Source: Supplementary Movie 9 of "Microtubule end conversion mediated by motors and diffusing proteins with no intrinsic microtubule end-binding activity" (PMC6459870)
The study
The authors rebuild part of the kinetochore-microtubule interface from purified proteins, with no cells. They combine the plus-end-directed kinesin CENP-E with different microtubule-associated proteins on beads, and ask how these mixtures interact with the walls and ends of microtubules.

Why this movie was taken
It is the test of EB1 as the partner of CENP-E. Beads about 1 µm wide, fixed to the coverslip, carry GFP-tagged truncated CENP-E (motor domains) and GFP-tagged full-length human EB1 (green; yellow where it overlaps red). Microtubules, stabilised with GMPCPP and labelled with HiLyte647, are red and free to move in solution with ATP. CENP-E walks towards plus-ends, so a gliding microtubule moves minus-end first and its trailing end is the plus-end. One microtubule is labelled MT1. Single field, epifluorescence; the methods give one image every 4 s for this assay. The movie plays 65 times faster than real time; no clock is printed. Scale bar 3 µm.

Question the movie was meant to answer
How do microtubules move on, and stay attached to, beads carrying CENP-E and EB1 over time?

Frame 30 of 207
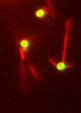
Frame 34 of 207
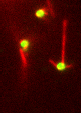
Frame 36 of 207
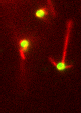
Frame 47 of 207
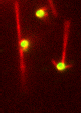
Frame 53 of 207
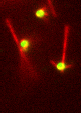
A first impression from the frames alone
End-holding is reversible: MT1 reaches its presumed plus-end, slides back to mid-wall, then returns to the same end without release. Frames show: MT1's tail disappears into the bead by frame 21. It re-emerges at frames 51-53, wanders, and reaches about 4 µm at frame 99. It is hidden again by frame 120. The two arms change reciprocally at a nearly constant total of about 6.6 µm, so this is displacement and not length change or tilt. Established: CENP-E is plus-end-directed and GMPCPP lattice should not depolymerise on this timescale. Inference: the CENP-E/EB1 contact is a mobile wall grip that the motor biases toward the end, so end-on and lateral attachment interconvert. The background predicts arrival at the plus-end, but not loss of the end followed by its recovery.

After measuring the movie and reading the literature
Microtubule end grip is lost and regained
A microtubule held by its end on a bead coated with CENP-E and EB1 slips back, wanders along its side without coming off, and then returns to the same end, as the paper's own movie legend and supplementary figure describe.

What was not tested comes first. There is no polarity mark, no EB1-alone or mutant bead, and no second EB1 movie, so the cause cannot be tested here. The event is one excursion of one microtubule, MT1 (1 of 1).

The event is real. On a bead carrying the plus-end-directed motor CENP-E and the microtubule binder EB1, MT1 glides until its trailing end reaches the bead, is held, slips back so that the bead grips its side, and returns to the same end without coming off. The upper arm lengthens at 0.233 µm per frame until the tail is hidden at frames 18-19, then stays at 6.99 µm (SD 0.05) in frames 22-50. The tail reappears at frames 52-54. MT1 then wanders with steps about seven times larger than when held and little net drift, shows a 4.2 µm lower arm at frame 100, and returns at 0.208 µm per frame by frame 119. The arms mirror each other (r = -0.991) at 7.14 ± 0.17 µm. The reader's 6.6 µm is slightly low.

I also ran the reader's own refuting test. Bright and dim marks on the lattice keep their place relative to the moving tip (correlation 0.69) but not to the bead (0.03). The lattice therefore slides; tilt and length change are excluded.

The interpretation is partly supported. Interconversion of end and side attachment is seen. That the motor biases the grip is inferred: the wander shows little bias. The return is only about 1.7-2 SD of a random walk with the wander's steps, and is noisier than the first glide; its speed match and the hold that follows favour motor drive. The long back-slip needs no special cause: resampled wander steps give one as large in 34% of simulated walks.

Without EB1, I noticed no sustained slip-back in four movies, but tracked only one Ska1 and two Ndc80 microtubules, one of them briefly. A one-frame tail with Ska1 coincides with a loose microtubule passing.

The finding is the authors' own. The movie's legend describes this loss, diffusion, return and re-coupling of MT1. The text counts reverse transitions in 29% of 31 microtubules and attributes them to EB1's fast diffusion when motors unbind. Fig. 5a marks the loss, Supplementary Fig. 7d plots a kymograph with the same phases beside a model, and Figs. 6 and 7 show repeats. The nearest outside work, Ndc80 nanobeads exchanging end-on for lateral attachment, is a different system. Nothing new remains.

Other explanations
1. Tilt or focus change: rejected, about 1%. Arms are reciprocal and lattice marks move.
2. Growth or shrinkage: rejected, about 1%. Total 7.14 ± 0.17 µm; GMPCPP lattice.
3. A second microtubule passing: rejected, about 1%. Tail and upper tip move together.
4. Pure diffusion throughout, with the return to the end by chance: about 5%. For: the return is only about 1.7-2 SD. Against: speed matches the glide, and the end then holds.
5. Flow or collisions dragging the microtubule: about 2%. Beads do not drift; flow unmeasured.
6. A directed back-slip in frames 88-100: not needed. Resampled wander steps give a run this large in 3.8% of single 12-step windows and in 34% of 48-step walks.

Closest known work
PMC6459870 (source; opened): same event, same microtubule, counted and modelled. Nothing is left as new.
PMC8050843 (opened by keyword): yeast Ndc80 nanobeads with Dam1; end-on attachment is exchanged for a lateral one. Differs: onto another microtubule, by Dam1 phosphorylation, no CENP-E or EB1.
PMC3748344 (not opened, abstract only): lateral to end-on conversion in human cells; forward direction only in the abstract.

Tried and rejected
- Drift and repeated frames, tilt and length change: excluded.
- Directed back-slip: tested by resampling, not supported.
- Ska1 movie: one-frame tail at frame 31 coincides with a loose microtubule drifting past in frames 30-33; not counted as a slip-back.
- Ndc80: my first second-bead kymograph was off centre and was redone. That tail stays hidden from about frame 80; the arm leaves its line after about 103, so it is followed only to there. The third bead is crowded and not used. Crossing microtubules appear beside the first.
- CENP-E-alone and Kinesin-1 movies: not tracked, so weak negatives.
- First script failed on import.
- Time base: at 4 s/frame the first glide is 3.5 µm/min, at 2.1 s 6.6 µm/min (about 6 in Fig. 5b). Fig. 5a's 2.1 min at the end loss and the kymograph suggest about 2.1-2.4 s/frame. Inference; it assumes these figures show MT1.

